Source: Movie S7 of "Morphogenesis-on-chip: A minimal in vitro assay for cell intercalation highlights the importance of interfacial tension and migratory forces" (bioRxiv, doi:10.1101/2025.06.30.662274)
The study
The authors confine groups of four MDCK epithelial cells on cross-shaped fibronectin micropatterns, film them live with far-red LifeAct (filamentous actin), and study the forces involved when cells exchange neighbours. Two opposite cells share a contact in the middle, called the central junction.

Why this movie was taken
It is an analysis animation of one quadruplet, not raw microscopy. Left: the segmented cells in different greys, with cell-cell contacts apparently drawn in blue, black dots apparently at the vertices, and six contact angles in degrees. Relative tension is inferred from these angles by force balance; it is not measured directly. Right: central junction length (µm) against relative central junction tension (Tcj). Pale dots are all frames, the red dot is the current frame, and dots are coloured by time. The regression line and grey 95% confidence band use the whole recording. The printed clock runs from 0 to 10.17 h, about 10 min per step. The left panel has no scale bar.

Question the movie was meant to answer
As the central junction changes over time, is its length related to its inferred relative tension, and if so how?

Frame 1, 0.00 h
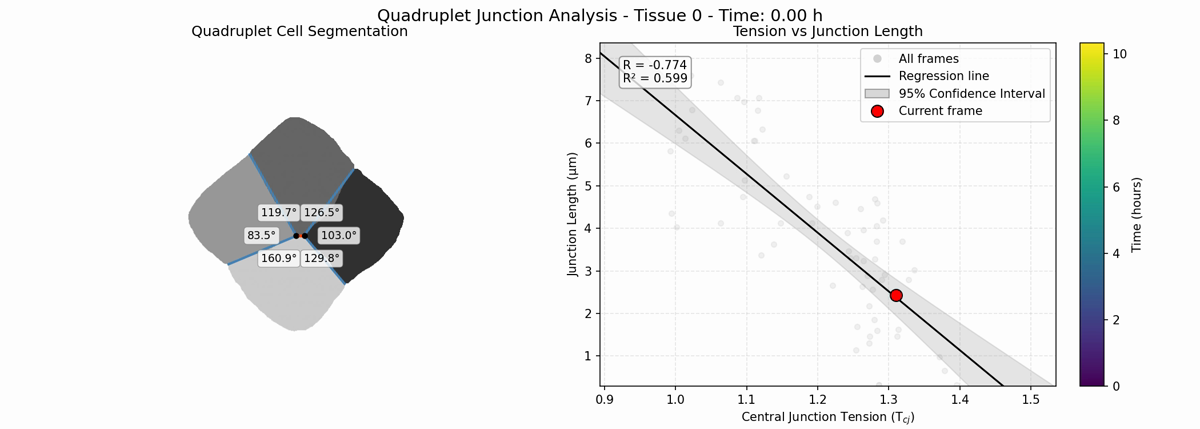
Four MDCK epithelial cells share a small fibronectin cross, making a minimal tissue in which one contact can be lost and a new one made. In epithelia, E-cadherin couples neighbouring cells to cortical actin, and myosin II pulls on that actin, so contacts are under tension. A contact's length reflects this pull balanced against adhesion, neighbouring contacts and each cell's grip on the substrate. In a neighbour exchange (T1 transition), the central junction shrinks to a four-way meeting point and a new one grows between the other pair. The experiment asks whether junction length follows inferred tension.

Here the upper and lower cells hold the central junction, keeping the two side cells apart. It is only about 2.4 µm long, so the quadruplet sits close to a four-way configuration, though one frame cannot say whether the contact is shrinking or growing. Its relative tension is about 1.3. The side cells meet it at 83.5° and 103.0°, tighter than the 120° expected if all three contacts pulled equally, so the central junction must pull harder than its neighbours on average. The unequal angles suggest uneven tension among the outer contacts. Myosin activity is a likely source, but neither it nor actin is shown here.

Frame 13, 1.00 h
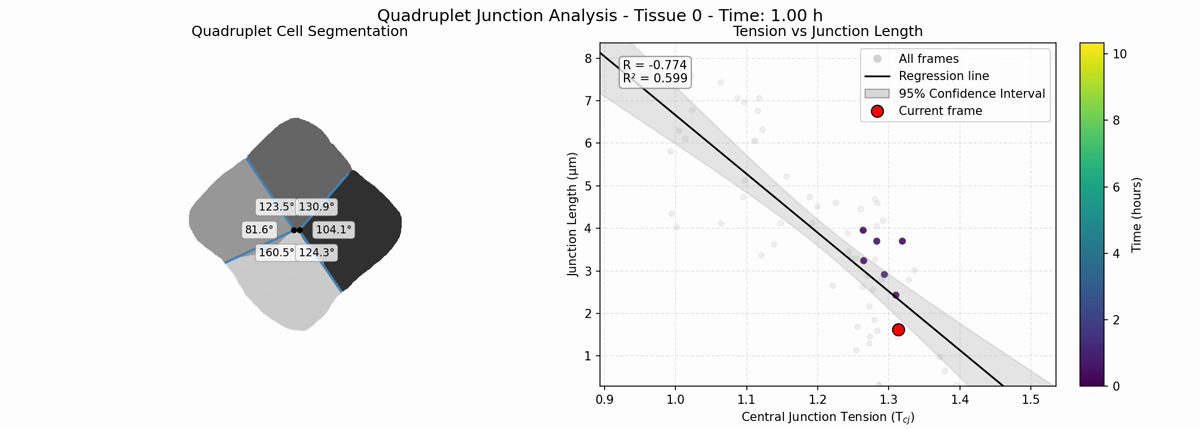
The central junction lengthens and then shortens without a neighbour exchange. The upper and lower cells stretch their shared contact from about 2.4 to 4 µm in the first 20 minutes, hold it near 3.7 µm, then lose about 2 µm between 0.67 and 1.00 h, leaving it at about 1.6 µm. The side cells come closer but remain separated. The group's outline barely changes, so the remodelling is local, probably because the cells' grip on the fibronectin holds their outer edges in place.

Inferred tension stays between about 1.26 and 1.32, rising slightly during the final shortening. That rise fits a stronger pull along the contact, probably from actomyosin, but is too small to establish a cause: the three angles around the left vertex can total well over 360°, so they carry several degrees of error. At nearly constant tension, length may instead follow shifts in adhesion, neighbouring contacts or cell traction.

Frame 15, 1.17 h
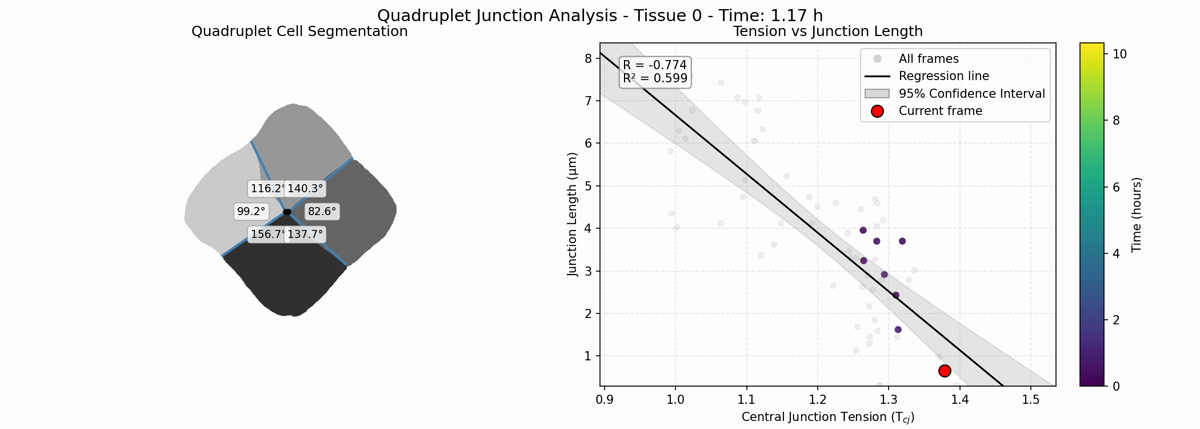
The quadruplet reaches the four-way state. The two side cells are now scored as meeting across the centre and the former upper and lower cells as parted. The cell shades and the outline, including the outer ends of all four contacts, match the previous frame turned about 90° clockwise. The analysis has probably reoriented the view along the new junction, since four cells are unlikely to rotate that far in 10 minutes with their shapes preserved.

The old contact was about 1.6 µm long and the new one is about 0.6 µm. At this length a small shift in the vertices could reverse the pairing or its reading, so one frame does not yet make this a completed neighbour exchange.

Inferred tension reads higher, about 1.38, but it now describes a different contact. The plotted values match the central pull divided by the mean pull of all five contacts, so equal pulls give 1.0 and four cells meeting symmetrically give about 1.31 by geometry alone. The left-hand angles total about 372°; trimming that excess brings the value to about 1.31. The rise therefore need not mean stronger actomyosin pull.

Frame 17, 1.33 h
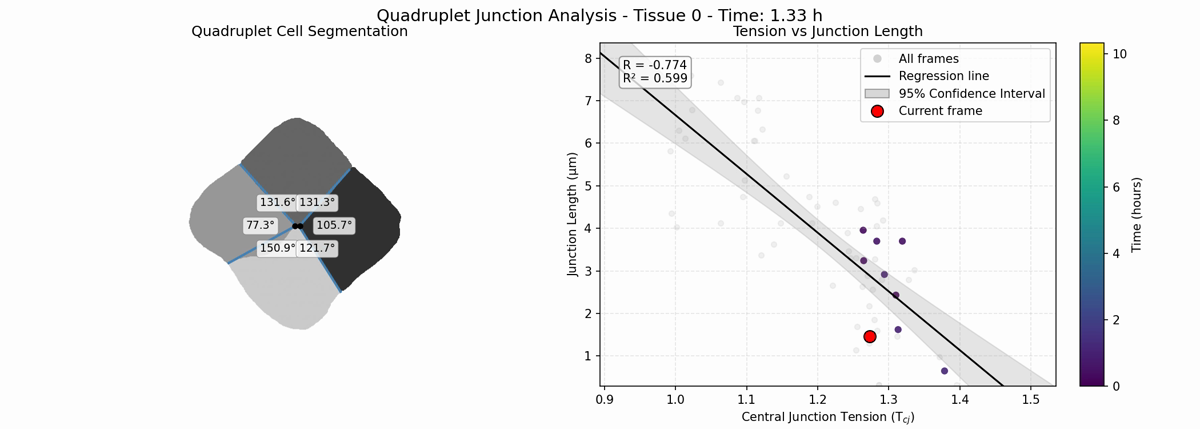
The original pair of cells has regained the central contact, so the pairing at 1.17 h did not last. The cells' order and overall outline match the previous frame turned back about 90° counterclockwise, restoring the arrangement of 1.00 h. The flip is best read as a brief crossing of the four-way state, or a segmentation error on a 0.6 µm contact, rather than a completed T1.

The cells may be hovering where either pairing is almost equally favourable, so small shifts in pull or adhesion could flip the contact before a new one matures. In the fly notum, junction lengths fluctuate and cells that reach a four-way vertex often re-form the lost junction (PMC5703647). LifeAct images would be needed to check here.

The restored contact is about 1.4 µm long at a tension near 1.27, close to its values at 1.00 h. The drop from 1.38 compares two different contacts, so it does not show actomyosin relaxing. The lower-left contact also curves away from its straight drawn line, making that vertex's angles uncertain. This point lies below the regression line: here the contact is short without unusually high inferred tension.

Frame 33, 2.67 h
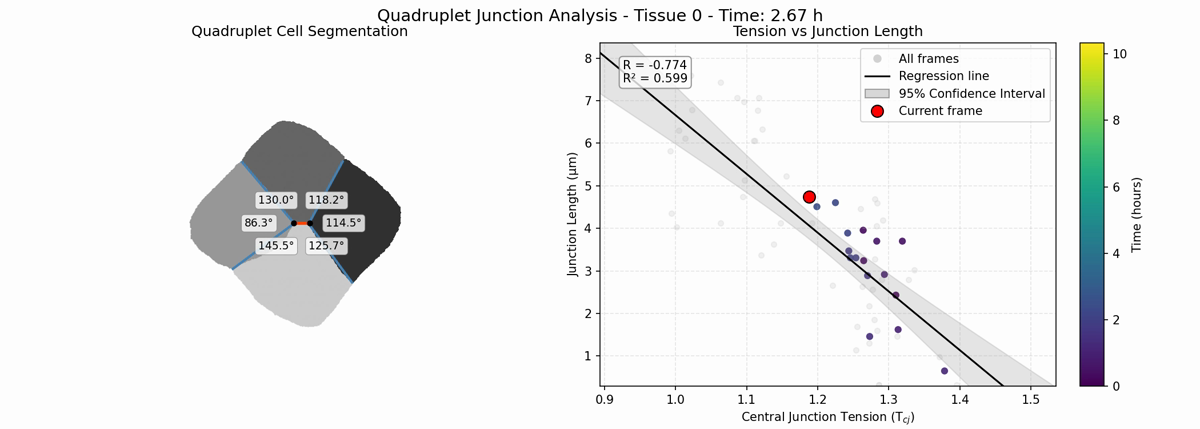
The quadruplet is moving away from the four-way state. The upper and lower cells extend their shared contact from about 1.4 to 4.7 µm, pushing the side cells further apart. Keeping the same partners for over an hour supports reading the 1.17 h flip as a brief crossing or an error, not a completed exchange.

Growth comes in steps. The contact roughly doubles within 10 minutes while tension stays near 1.27, pauses around 3.3–3.5 µm until 2.00 h, reaches about 4.6 µm by 2.33 h and then nearly levels off. Tension drifts from 1.27 to about 1.23 by 2.33 h, then falls faster, to 1.19, as the right-hand angle opens from 108° to 114.5°. The right-hand cell also starts to give up spread area, about a tenth of its footprint since 1.33 h.

Longer contact now accompanies lower inferred tension, as expected if cortical pull weakens or adhesion expands the contact. But vertices sliding apart between fixed outer ends would by themselves lower the value to about 1.20 at this length. Relaxation therefore need not have driven the growth.

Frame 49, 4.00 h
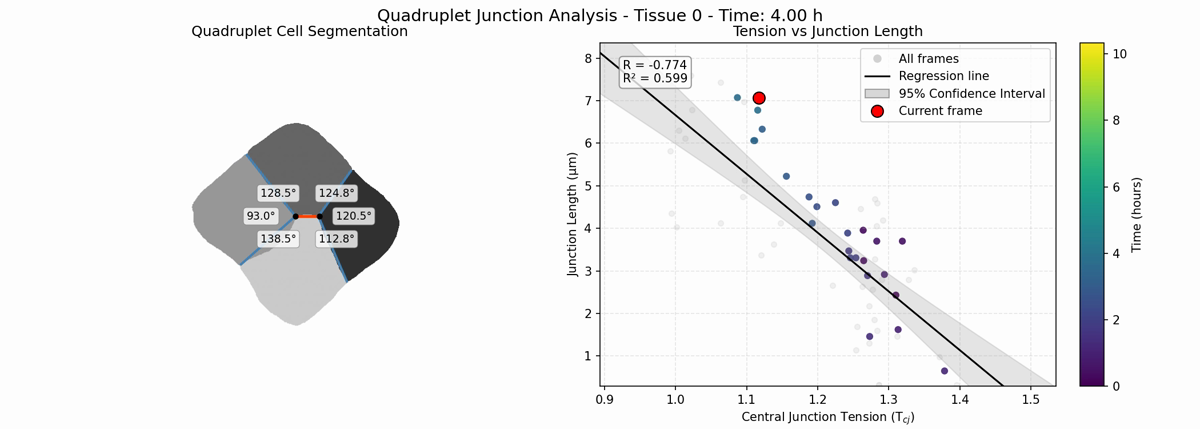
The upper and lower cells keep extending their shared contact, from about 4.7 to 7.1 µm, while the right-hand cell draws back. That cell loses about a fifth of its footprint, and its contact with the upper cell shortens from about 21 to 16 µm, so the right-hand vertex may be following its retreat. Weaker grip on the fibronectin or contraction of that cell could cause this; neither is shown.

After a brief dip to 4.1 µm, the contact gains about 2 µm by 3.17 h, pauses near 6 µm, then reaches about 7 µm at 3.67 h and holds roughly there. Inferred tension falls with the first burst, from 1.19 to about 1.11 by 3.33 h, then fluctuates between 1.09 and 1.12 while the contact gains its last micrometre. Length therefore also depends on something other than relative pull.

The right-hand cell now meets the contact at 120.5°, near equal pull, whereas the left-hand cell's angle is only 93°. The left-hand cell bulges past the straight line drawn for its lower contact, so its true angle may be wider and the tension overestimated, which could partly explain why recent points sit above the regression band.

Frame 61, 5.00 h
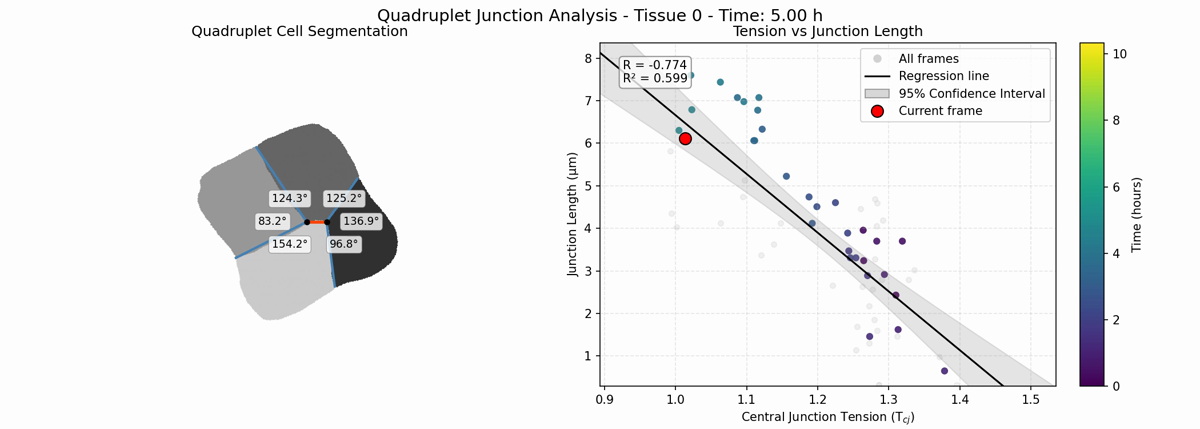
The quadruplet separates length from inferred tension: the central contact first lengthens as tension falls, then shortens without tension recovering. The upper and lower cells extend it from about 7.1 to 7.6 µm by 4.50 h as tension drops from 1.12 to 1.02, then lose about 1.5 µm while tension stays near 1.01. A stronger pull along this contact is therefore not evident. Weaker adhesion could shorten it, or the left-hand cell pressing inward: its footprint keeps growing, while the right-hand cell's is now about a third smaller than at 1.33 h.

The group also skews. With the view apparently aligned to the contact, the outline turns about 13° clockwise, so the contact has probably tilted relative to the cross as cells shift their grip. The right-hand angle opens from 120.5° to about 137°, while the left-hand one narrows from 93° to 83°. The contact thus pulls less than its neighbours at one end and more at the other, implying stronger outer contacts on the right. The near-1 value hides that asymmetry. Vertex spreading between fixed outer ends would have lowered it only to about 1.14 at 7.6 µm, so much of the remaining fall may reflect skewing rather than actomyosin relaxation.

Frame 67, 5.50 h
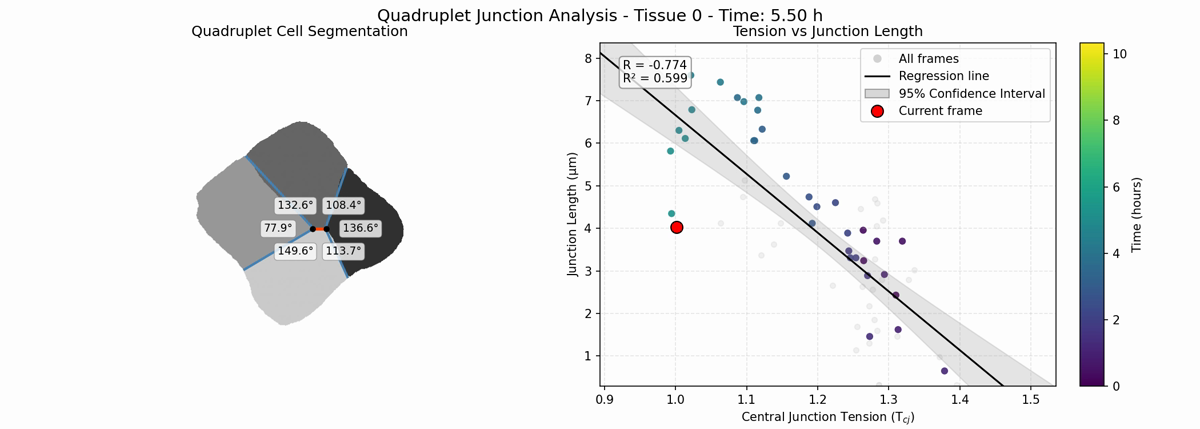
The upper and lower cells keep losing their shared contact, which shrinks from about 6.1 to 4.0 µm, but keep their partners. Most of the loss, about 1.5 µm, comes between 5.17 and 5.33 h. Inferred tension stays within about 0.99–1.01, so the contact retraces its length without retracing its tension: near 4 µm it was about 1.2–1.3 earlier. The latest points fall below the regression band, and angle error is unlikely to explain this, because the angles at each vertex now total close to 360°.

With no sign of a stronger relative pull, the shortening probably reflects reduced adhesion or side cells moving inward, though a matching rise in tension across all contacts would go undetected. The lower cell loses about a tenth of its footprint while the left-hand cell gains slightly, so the lower cell may also be drawing back.

The skew partly reverses as the outline turns counterclockwise around the contact. The right-hand cell's two contacts become nearly symmetric (108° and 114°), suggesting more even pulls there. The side-cell angles remain unequal, 78° against 137°, so the near-1 value still averages mismatched ends.

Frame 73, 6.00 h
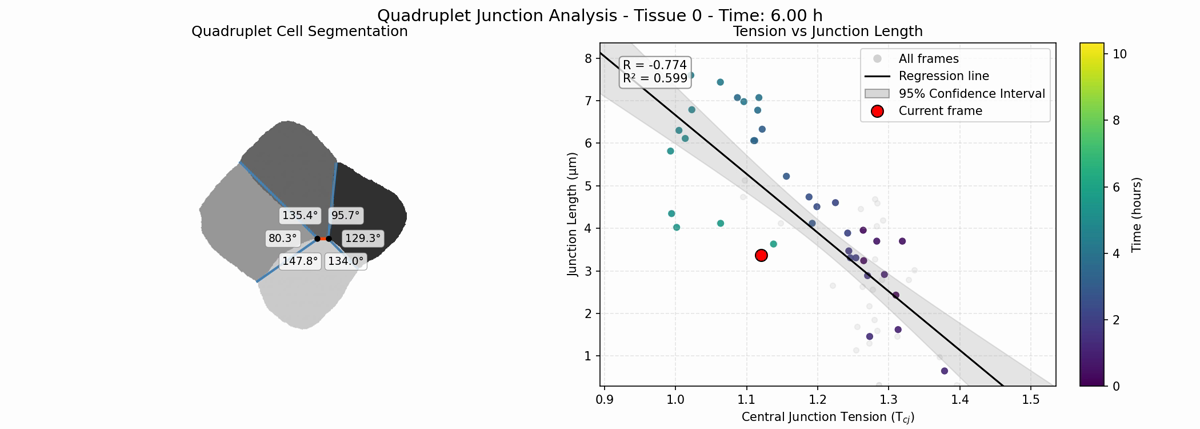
The upper and lower cells keep losing shared contact, but more slowly, and inferred tension now recovers. The contact holds near 4 µm until 5.67 h while tension rises from 1.00 to about 1.06, then shortens to about 3.4 µm as tension reaches 1.14 and settles near 1.12. This ends the earlier phase of shortening at flat tension.

A stronger actomyosin pull along the contact could explain the order, tension first and shortening after, but the rise comes mostly from one end. The right-hand cell's angle narrows from 137° to 129°, while the left-hand one changes only 2°. The outline also keeps turning counterclockwise around the contact, so shifting cell geometry could contribute. The even pulls at 5.50 h were transient: the right-hand cell's contacts now sit at 96° and 134°, implying the strongest pull along its lower contact, which has shortened.

The lower cell bulges past its straight left-hand line, so tension may be underestimated, partly explaining why this point remains below the regression band.

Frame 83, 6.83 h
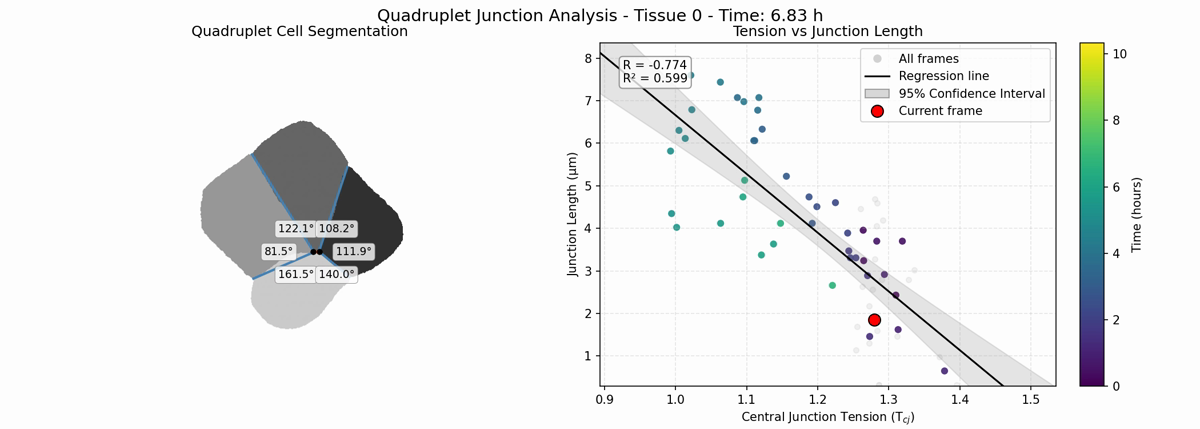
The upper and lower cells briefly rebuild their shared contact, then shorten it sharply as the lower cell draws back. Length recovers from about 3.4 to 5.1 µm by 6.33 h with inferred tension near 1.10, then falls to about 1.9 µm in 30 minutes while tension rises to 1.28. The lower cell becomes rounder and ends with about 15% less footprint than at 6.00 h, while the left-hand cell spreads into the space. Partners are unchanged, but the quadruplet is near the four-way state again, back at the length and tension seen around 1.00–1.33 h.

Unlike the earlier shortening at flat tension, this one fits a growing actomyosin pull along the contact. But the two change together, and a symmetric four-way meeting gives about 1.31 by geometry, so converging vertices would raise the value whatever drives them. Withdrawal of the lower cell could also empty the contact.

The contact shifts toward the lower cell as the upper cell wedges in. The angles imply stronger pull along the lower contacts than the upper ones at both ends, consistent with that shift, although the curved lower-left contact makes its angles uncertain.

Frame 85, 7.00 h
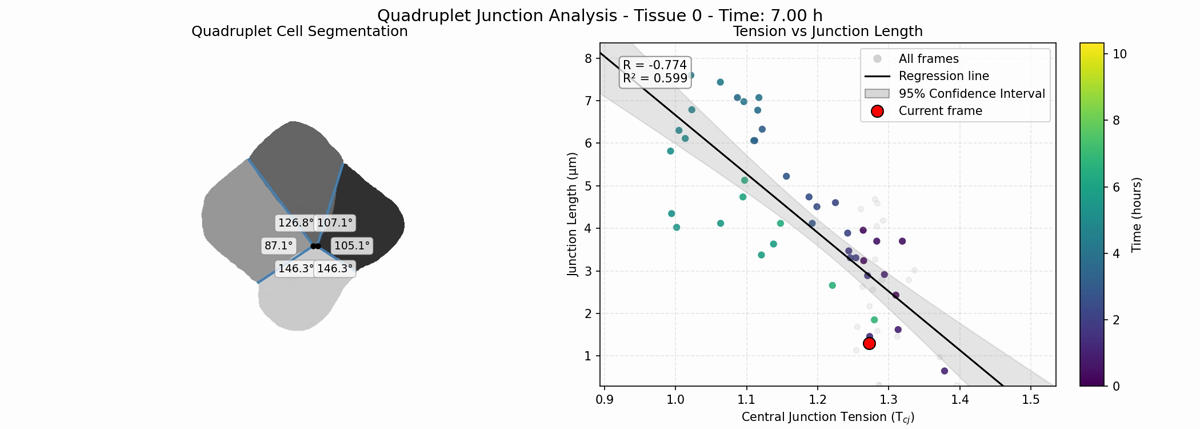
The upper and lower cells continue to lose their shared contact, but more slowly, from about 1.9 to 1.3 µm. The side cells are nearly touching, yet the partners have not changed. The vertices may be nearing a four-way meeting, though a single step does not show that an exchange will follow.

Inferred tension stays near 1.27, so this last shortening shows no rise in relative pull and falls below the regression band. The flat value hides opposite changes: the left-hand cell's angle opens from 81.5° to 87°, while the right-hand one closes from 112° to 105°, making the ends more alike.

The lower-left contact now lies almost along its straight line, and its vertex's angles total 360° instead of 365°. The large gap in pull between the left-hand cell's lower and upper contacts at 6.83 h, nearly threefold by those angles, was therefore probably exaggerated by curvature; it is now about 1.4-fold. The angles still suggest stronger lower contacts, but the junction has moved slightly back toward the upper cell, so other forces, such as traction or cell pressure, probably help position it.

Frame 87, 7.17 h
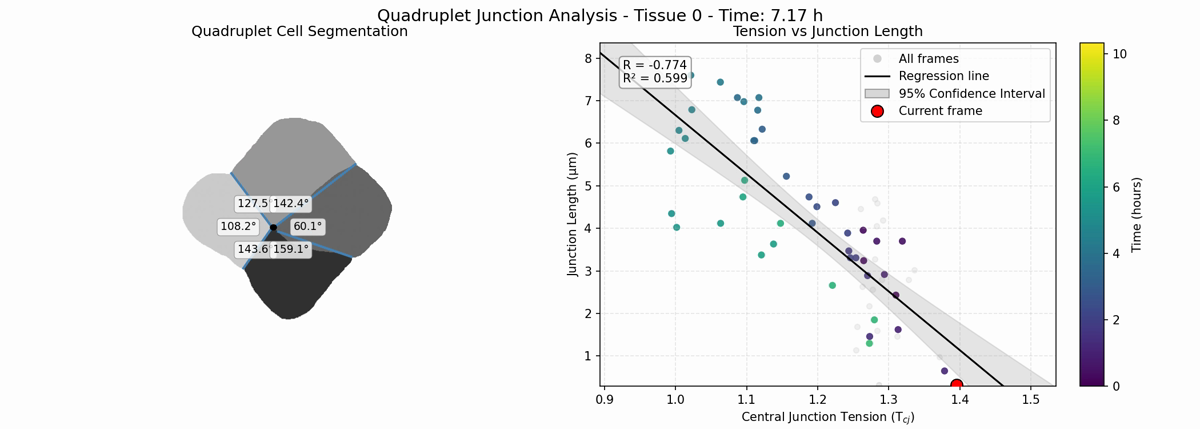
The quadruplet crosses the four-way state again. The former side cells now meet, while the former upper and lower cells have apparently lost their shared contact. As at 1.17 h, the whole group appears turned about 90° clockwise, again best explained by aligning the view to a new central contact. This crossing follows a steady loss from about 5.1 µm since 6.33 h, together with the lower cell's withdrawal, so it looks more like a genuine contact collapse than the earlier flip did. In the fly germband, inferred tension rises on junctions that contract actively but stays flat in passive exchanges (PMC11658770). The rise before this collapse resembles the active kind, but does not settle it. Still, the new contact is only about 0.3 µm long, and the earlier flip reversed within 10 minutes.

The jump in inferred tension from 1.27 to about 1.40 compares different contacts and should not be read as an actomyosin surge. The left-hand angles total about 379°; trimming that excess brings the value to about 1.31, the symmetric four-way figure. The former upper cell also bulges past its straight lower contact, making its 60° angle too narrow. Only sustained growth of the new contact would show that the cells have stabilised it.

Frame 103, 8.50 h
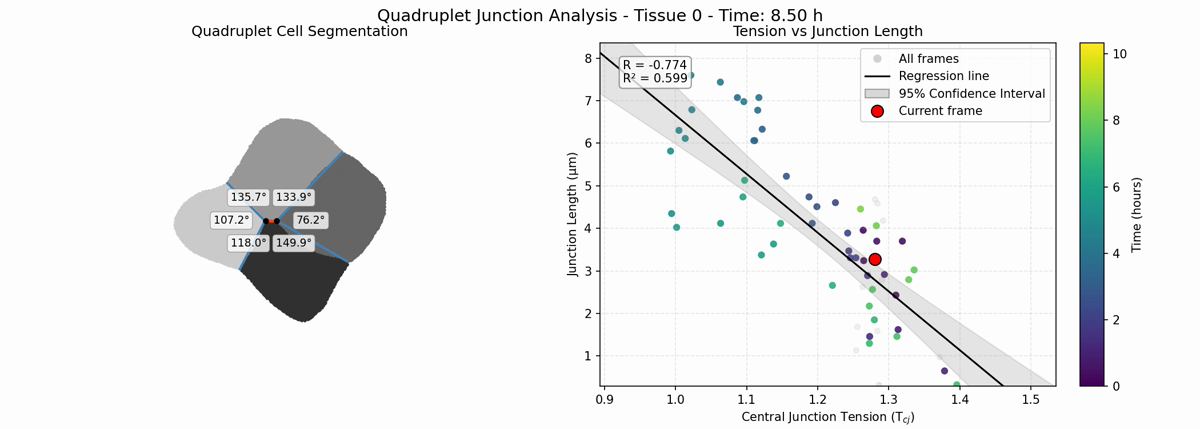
The quadruplet has now probably completed a neighbour exchange. The former side cells keep and extend their new contact for 80 minutes, unlike at 1.17 h, while the former upper and lower cells stay apart. The contact grows from about 0.3 to 3.0 µm by 7.83 h, peaks near 4.5 µm at 8.33 h, then drops to about 3.3 µm, so it lasts but is not yet steady.

Inferred tension falls from 1.40 to 1.27 by 7.50 h, though the first value was unreliable. It then stays between 1.26 and 1.34, even rising near 7.83 h as the contact grows. Extension therefore needs no steady relaxation; the separated cells may draw the vertices apart by traction or cortical pull. In the fly germband, new junctions lengthen in pulses as the two cells flanking their ends contract (PMC4775222). Here the former lower cell stays withdrawn, but the former upper cell spreads slightly, so matched contraction of both is not evident.

The left-hand angles now total about 361°, making this contact's direction more reliable. The right-hand cell's angle opens from 60° to 76°, but its lower contact still bulges past the straight line, so tension is probably overestimated.

